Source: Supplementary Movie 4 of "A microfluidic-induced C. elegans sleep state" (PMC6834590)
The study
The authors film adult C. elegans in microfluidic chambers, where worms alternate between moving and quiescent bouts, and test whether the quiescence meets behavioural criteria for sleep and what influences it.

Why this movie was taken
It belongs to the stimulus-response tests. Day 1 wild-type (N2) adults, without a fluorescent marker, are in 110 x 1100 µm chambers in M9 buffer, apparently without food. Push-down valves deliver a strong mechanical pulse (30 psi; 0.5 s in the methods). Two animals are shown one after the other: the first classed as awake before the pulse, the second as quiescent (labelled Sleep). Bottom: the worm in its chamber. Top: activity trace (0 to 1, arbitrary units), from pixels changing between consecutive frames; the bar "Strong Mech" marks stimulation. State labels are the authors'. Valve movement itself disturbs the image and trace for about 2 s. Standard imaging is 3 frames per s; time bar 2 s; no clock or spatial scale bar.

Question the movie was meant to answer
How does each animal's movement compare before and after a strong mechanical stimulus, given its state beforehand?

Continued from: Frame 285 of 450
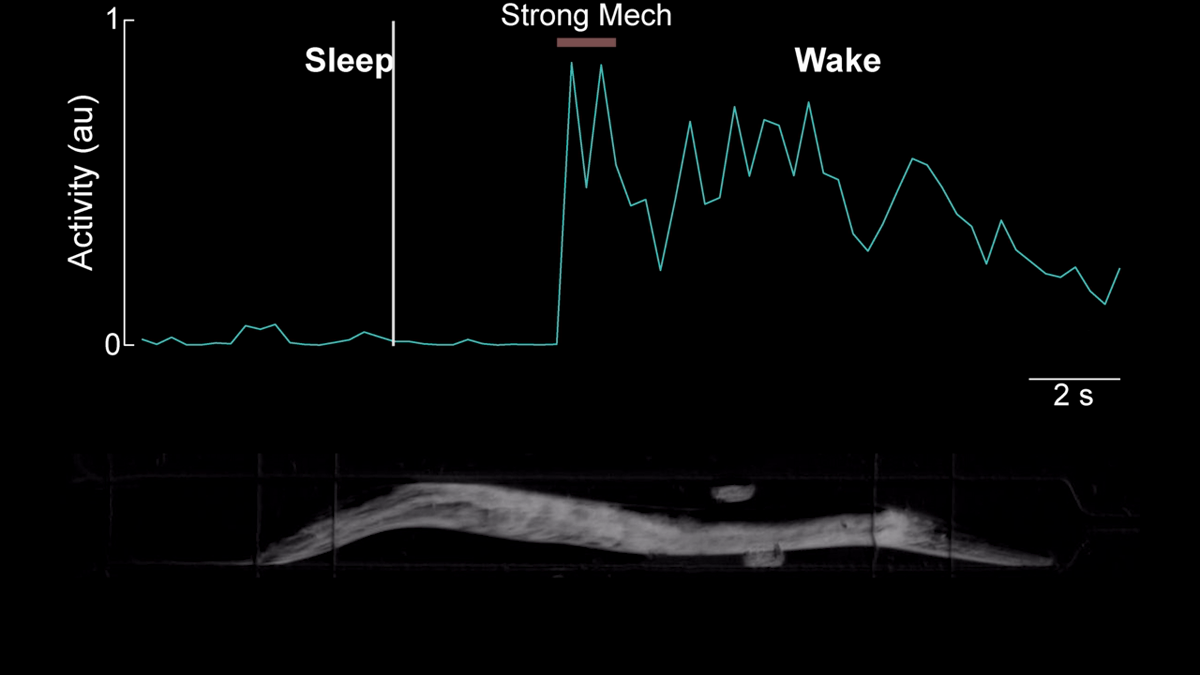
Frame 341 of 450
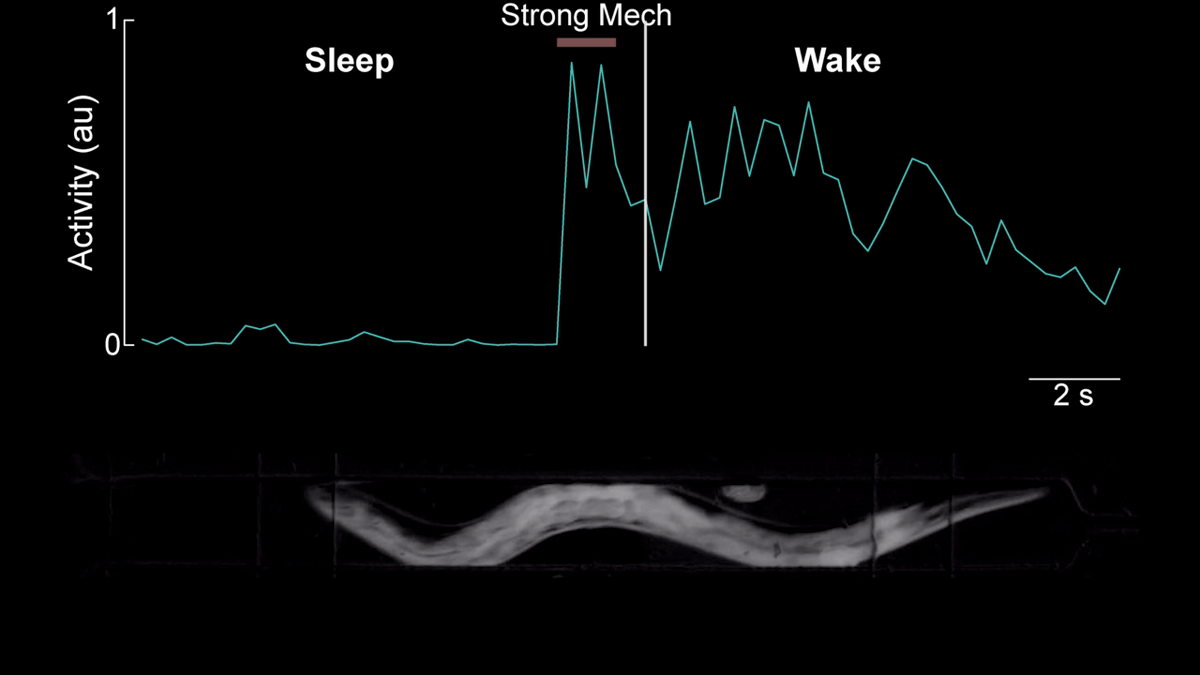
The second worm's quiescence reverses quickly under the strong stimulus. For another 3.6 s it holds the same shallow bend with activity near zero. The valve edges then light up across the chamber over its neck and its tail region. About 1 s into the pulse, one bend has already deepened and the end near the chamber mouth has lifted. By about 0.7 s after the pulse, both ends have crossed to the opposite wall and the body forms deeper waves, like those of the awake worm.

The twin spikes and the blurred mid-body are partly valve disturbance. In the companion weak-pulse movie, valve action gives similar twin spikes but leaves a sleeping worm's bends in place. Here the deep bends remain once the chamber recovers, so muscle contraction probably made them. Flow or body movement is not absent: one loose egg barely moves, but another, lying under the body, shifts roughly 70 µm toward the chamber mouth. Paralysis is therefore unlikely: mechanosensory input, route unknown, apparently overcame RIS-like inhibition.

The opposite end now shows a thin, whip-like tip, so the end near the mouth is probably the head. The main bend shifts headward in two steps, which suggests an AVA-driven reversal, but large steps and little net travel leave direction open. Activity beyond the valve window will be the firmer test.

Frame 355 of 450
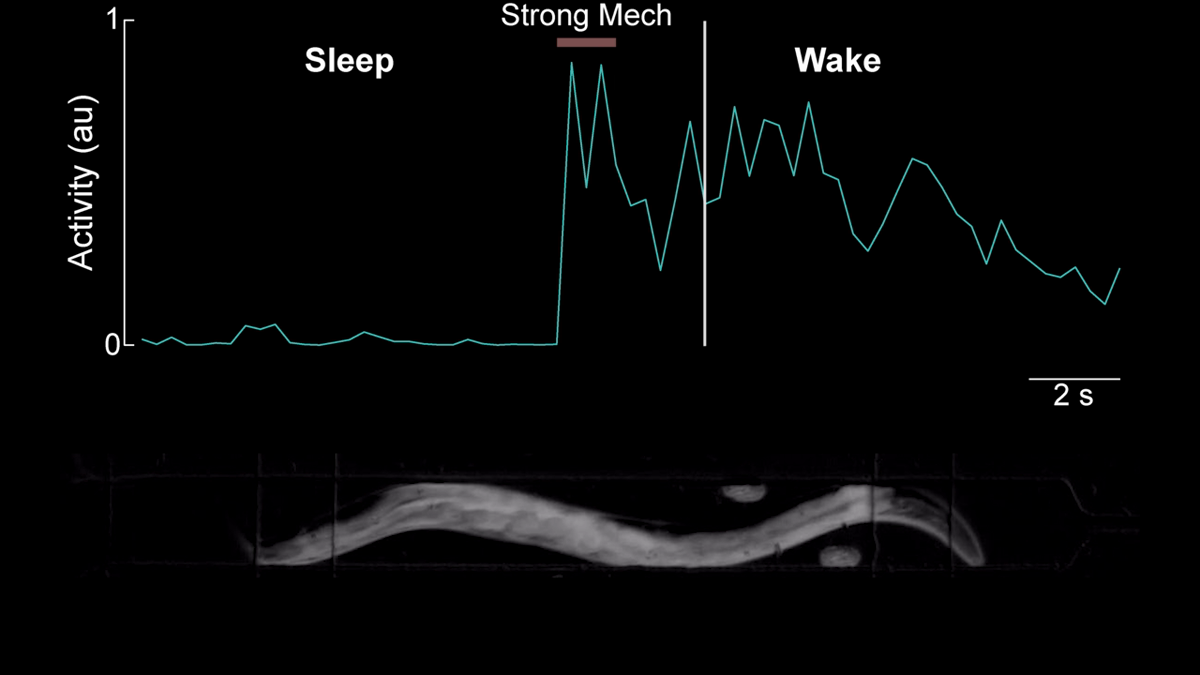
The second worm is now truly awake. This 1.3 s falls about 2 s or more after pulse onset, and the loose egg beside its mid-body stays put, so muscle contraction, not valve disturbance or flow, is moving the animal. For the first second its bends stay almost fixed in the chamber while the body slides some 20 to 30 µm tailward through them, away from the chamber mouth, as activity dips to about 0.23. A body sliding back along its own bends is what backward crawling with good wall grip looks like, so AVA and A-type motor neurons are probably active.

The far end then drops to the opposite wall, and within one 0.3 s step the head swings across as well, around a peak near 0.69. In that step the bends move about a quarter wavelength tailward, so forward bending may already be taking over, though one step is thin evidence. Arousal therefore outlasts the stimulus, as in the awake worm.

The mouth end shows a clear tip beyond the granular intestine, favouring the head. The second loose egg, now in full view, is most likely the one that lay partly hidden under the body before the pulse, so it was uncovered rather than newly laid.

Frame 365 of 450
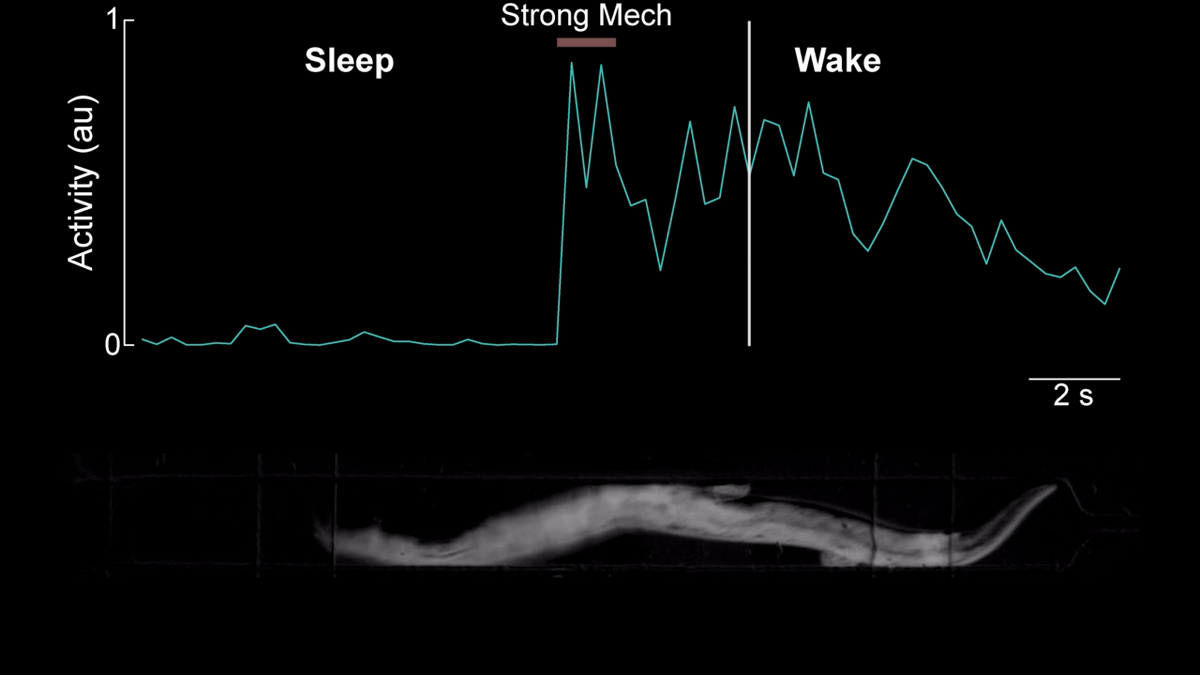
The aroused second worm has switched direction and now travels toward the chamber mouth, about 3 s after the pulse ended. Its mouth end flips from one wall to the other and reaches into the narrowing, forming a new bend. The bends already present shift step by step toward the opposite end while the whole body gains ground, so wave and travel run in opposite directions, as thrust against the walls requires. If the mouth end is the head, this is forward crawling after the probable brief reversal, with control probably passing from AVA and A-type to AVB and B-type motor neurons.

The direction is more secure than before, although the last step covers nearly half a wavelength. The loose eggs barely move, arguing against flow. Activity rises from about 0.44 to 0.73, then dips to 0.53, so the drive is sustained. Coordinated propagation, not just twitching, shows that this worm's locomotor circuit works soon after quiescence ends.

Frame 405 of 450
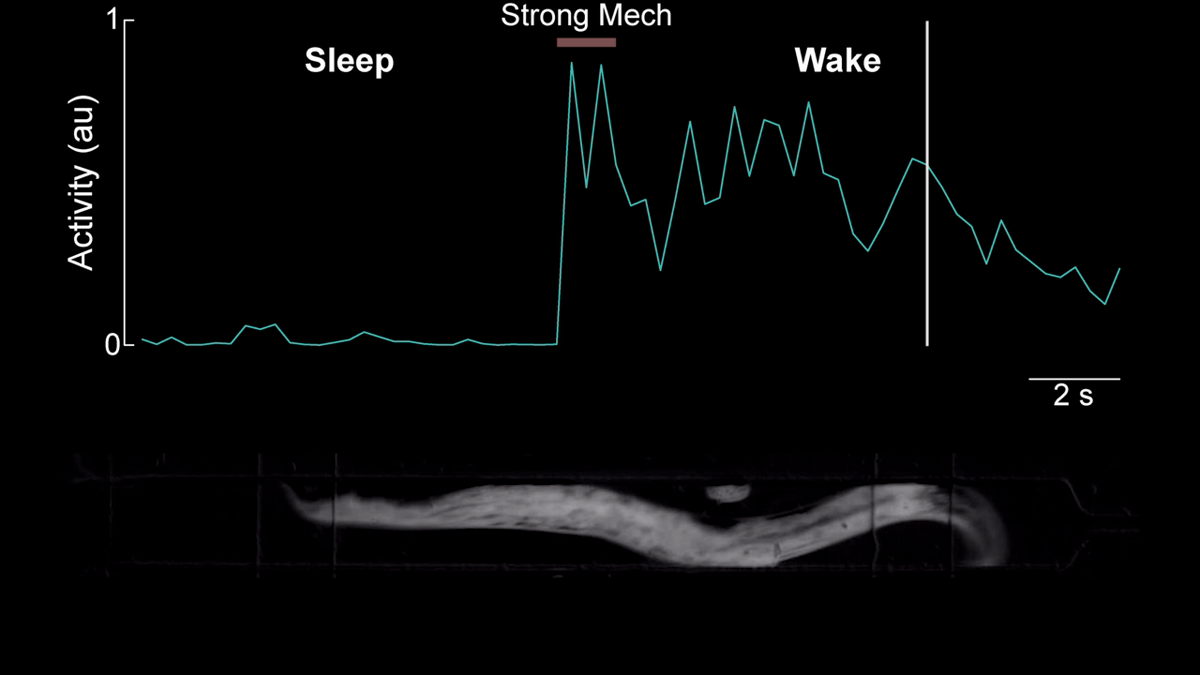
The aroused second worm keeps its locomotor drive up to about 7 s after the pulse, but its forward crawling is interrupted by a withdrawal. For about 1.3 s, bends travel stepwise away from the chamber mouth as the leading end sweeps from one wall to the other, as forward propulsion requires, while activity peaks near 0.75. Yet the body gains little ground, probably because the head has met the narrowing.

The animal then slides away from the mouth by roughly 75 µm within about 0.7 s and lies almost still for the next second, with activity at its lowest, 0.29. Head contact could have shifted control briefly from AVB to AVA, but the bends change too abruptly at the start to show a backward wave, so slippage remains possible. The drive then recovers to about 0.57: the leading end curls into a new bend, older bends shift tailward and the far end moves mouthward, so forward crawling resumes.

The far end's fine, pointed tip supports calling it the tail. The dip is thus a pause between bouts, not renewed quiescence.

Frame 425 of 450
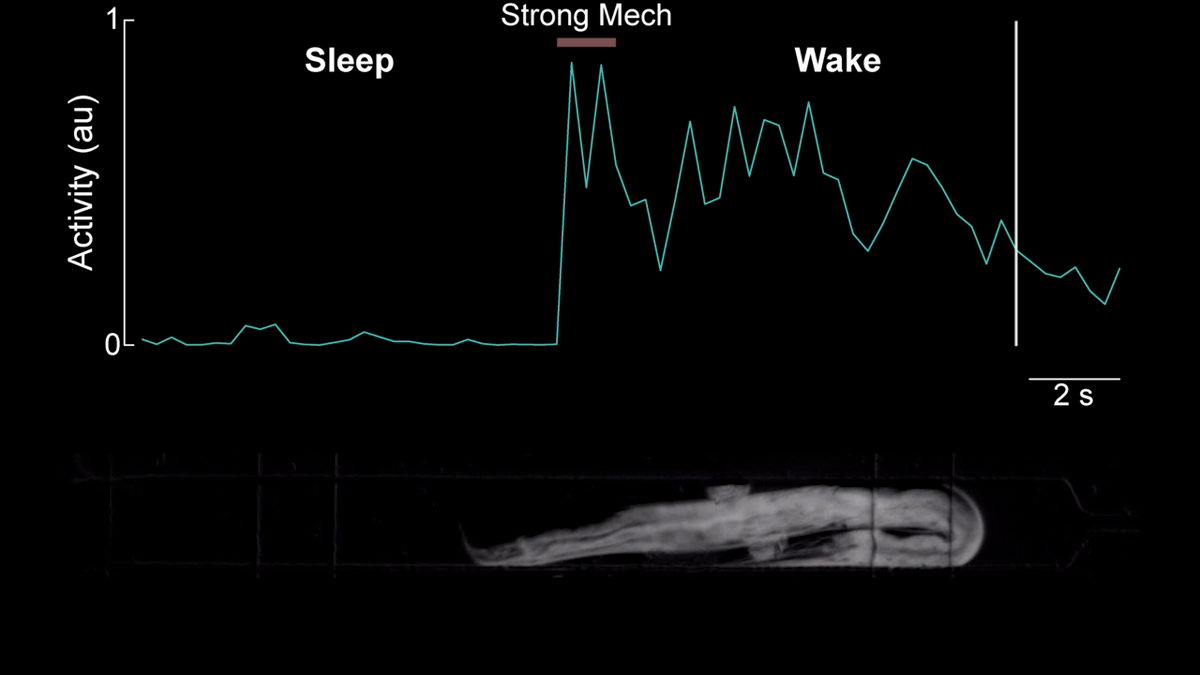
The aroused second worm turns around: its head folds back along its own body, and the trunk crawls forward through the hairpin. Over about 2 s, the curl near the chamber mouth becomes a tight fold and then stays almost in place, while the fine-tipped tail steadily closes in by roughly 0.2 mm, judged from the chamber width. The bend is therefore passing tailward along the body, as expected of AVB-driven forward travel.

The posture resembles an omega turn, in which other work implicates SMD and RIV head motor neurons in a deep ventral bend. The ventral side is not identifiable here, and the dead end may have guided the head around.

Activity falls from about 0.55 to 0.25, rebounds to 0.38 and ends near 0.29 even though this is among the worm's most effective travel. A body sliding along its own path changes fewer pixels than wall-to-wall bending, so the decline partly reflects a change of gait, perhaps with fading arousal. It is not a return to sleep.

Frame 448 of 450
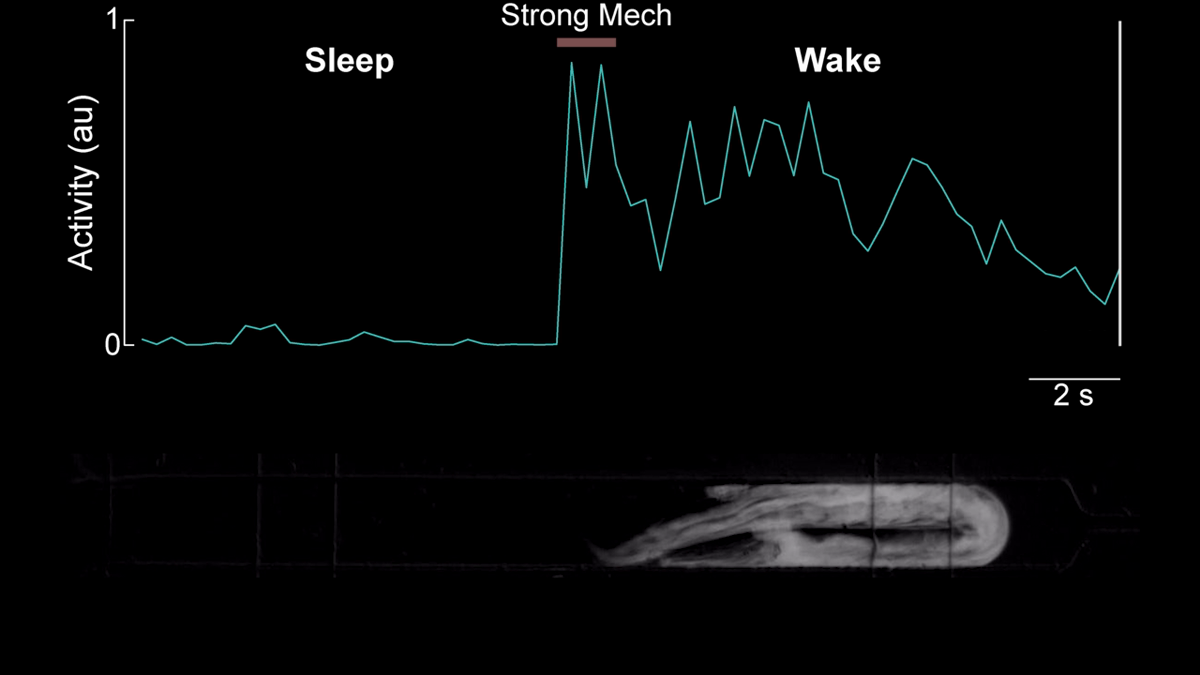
The aroused second worm keeps threading itself through the hairpin, so it is still crawling forward at the end of the movie, about 11 s after the pulse. The tail tip advances roughly 0.15 mm while the fold itself shifts only about 0.03 mm. In the returning limb, the bright front of the intestine moves steadily away from the chamber mouth, with the paler head leading it, so the head end has completed the turn and wider trunk is following. The loose egg against the wall stays put as the body slides past it, so the travel is self-powered.

Tail advance slows from about 0.09 to 0.05 mm per s as activity dips to about 0.12. The last rebound to 0.24 brings no clear gain in speed, so it does not show a renewed run. This part of the decline therefore reflects weaker locomotor drive as well as the gait change, probably as arousal fades. Even the dip stays well above the sleep baseline.

Both animals peaked near 0.75 after valve disturbance had passed, despite opposite starting states. This quiescence is thus readily reversible, as sleep requires. One worm per state, and so strong a stimulus, cannot show whether sleep raises the response threshold.

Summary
Adult *C. elegans* crawl by passing body wall muscle contractions along the body. In other work, AVB and AVA premotor interneurons drive forward and backward travel, while RIS and related neurons suppress movement in sleep.

Each trial lasts about 21 s, with the pulse starting near 9 s. The awake worm, its tail toward the chamber mouth, first crawled slowly backward, stalled when the tail met the dead end, and nearly paused (activity about 0.03 to 0.37). During and after the pulse it bent vigorously, probably running forward at a little over 1 Hz and gaining roughly 0.15 mm before its head wedged beside laid eggs. It peaked near 0.75 at about 16.5 s. From about 18 s it slowed and mostly crawled backward again, with a brief forward move at the end.

The second worm, its head toward the chamber mouth, held one shallow bend for 9 s, with activity near zero. Deeper bends formed during the pulse. By about 11.5 to 13 s it was moving after the valve disturbance had passed, probably backward, then forward. It peaked near 0.75 at about 14.5 s, withdrew briefly, then threaded through a hairpin turn from about 17 s until the end, as activity declined unevenly.

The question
Both animals moved far more after the pulse. The awake worm rose from slow crawling (frames 1–71) to sustained bending (125–175); the quiescent worm went from near immobility (228–285) to full locomotion (355–448). The contrast before the pulse largely disappears afterwards, since both peak near 0.75. The quiescence is therefore rapidly reversible and not paralysis.

The movie answers the question clearly for these two animals, but only partly as a general claim. There is one worm per state, and the first 2 s (frame 111, and part of 341) are contaminated by valve disturbance, so response latency cannot be compared. With no weaker stimulus, it does not test whether sleep raises the arousal threshold. The companion weak-pulse movie bears on that: its sleeping animal shows only the brief valve spikes and keeps its posture, but it too is one animal.

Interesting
1. The quiescent worm lay in a shallow bend, and deep waves returned on arousal. Muscle tone may fall during this quiescence, but confidence is low: the sleeping animal in the companion movie holds deeper bends, and in larval lethargus quiescent bends are kept by active muscle (PMC4099128). Measuring curvature across many bouts, with muscle calcium imaging and RIS silencing, would test it.

2. Elevated movement outlasted the pulse by many seconds in both worms, but faded unevenly. A persistent arousal signal, perhaps neuromodulatory, could hold locomotor drive high. The persistence is well supported; the mechanism is a guess. Longer recordings of neuropeptide or monoamine mutants, scored by body speed because gait alters pixel activity, would test it.

3. The two worms probably escaped in different directions: the awake one forward, the quiescent one briefly backward, then forward into an omega-like turn. Front touch neurons favour reversal and rear ones forward speeding in other work (PMC6435754), and the valves seem to press near both head and tail, so the outcome may depend on where each body lay, which way its dead end was, or its prior state. Confidence is moderate for the awake worm's forward run and for the turn, and low for the cause of the difference. Faster imaging with AVA, AVB and RIV calcium reporters, and valves pressed over one end at a time, would separate these.

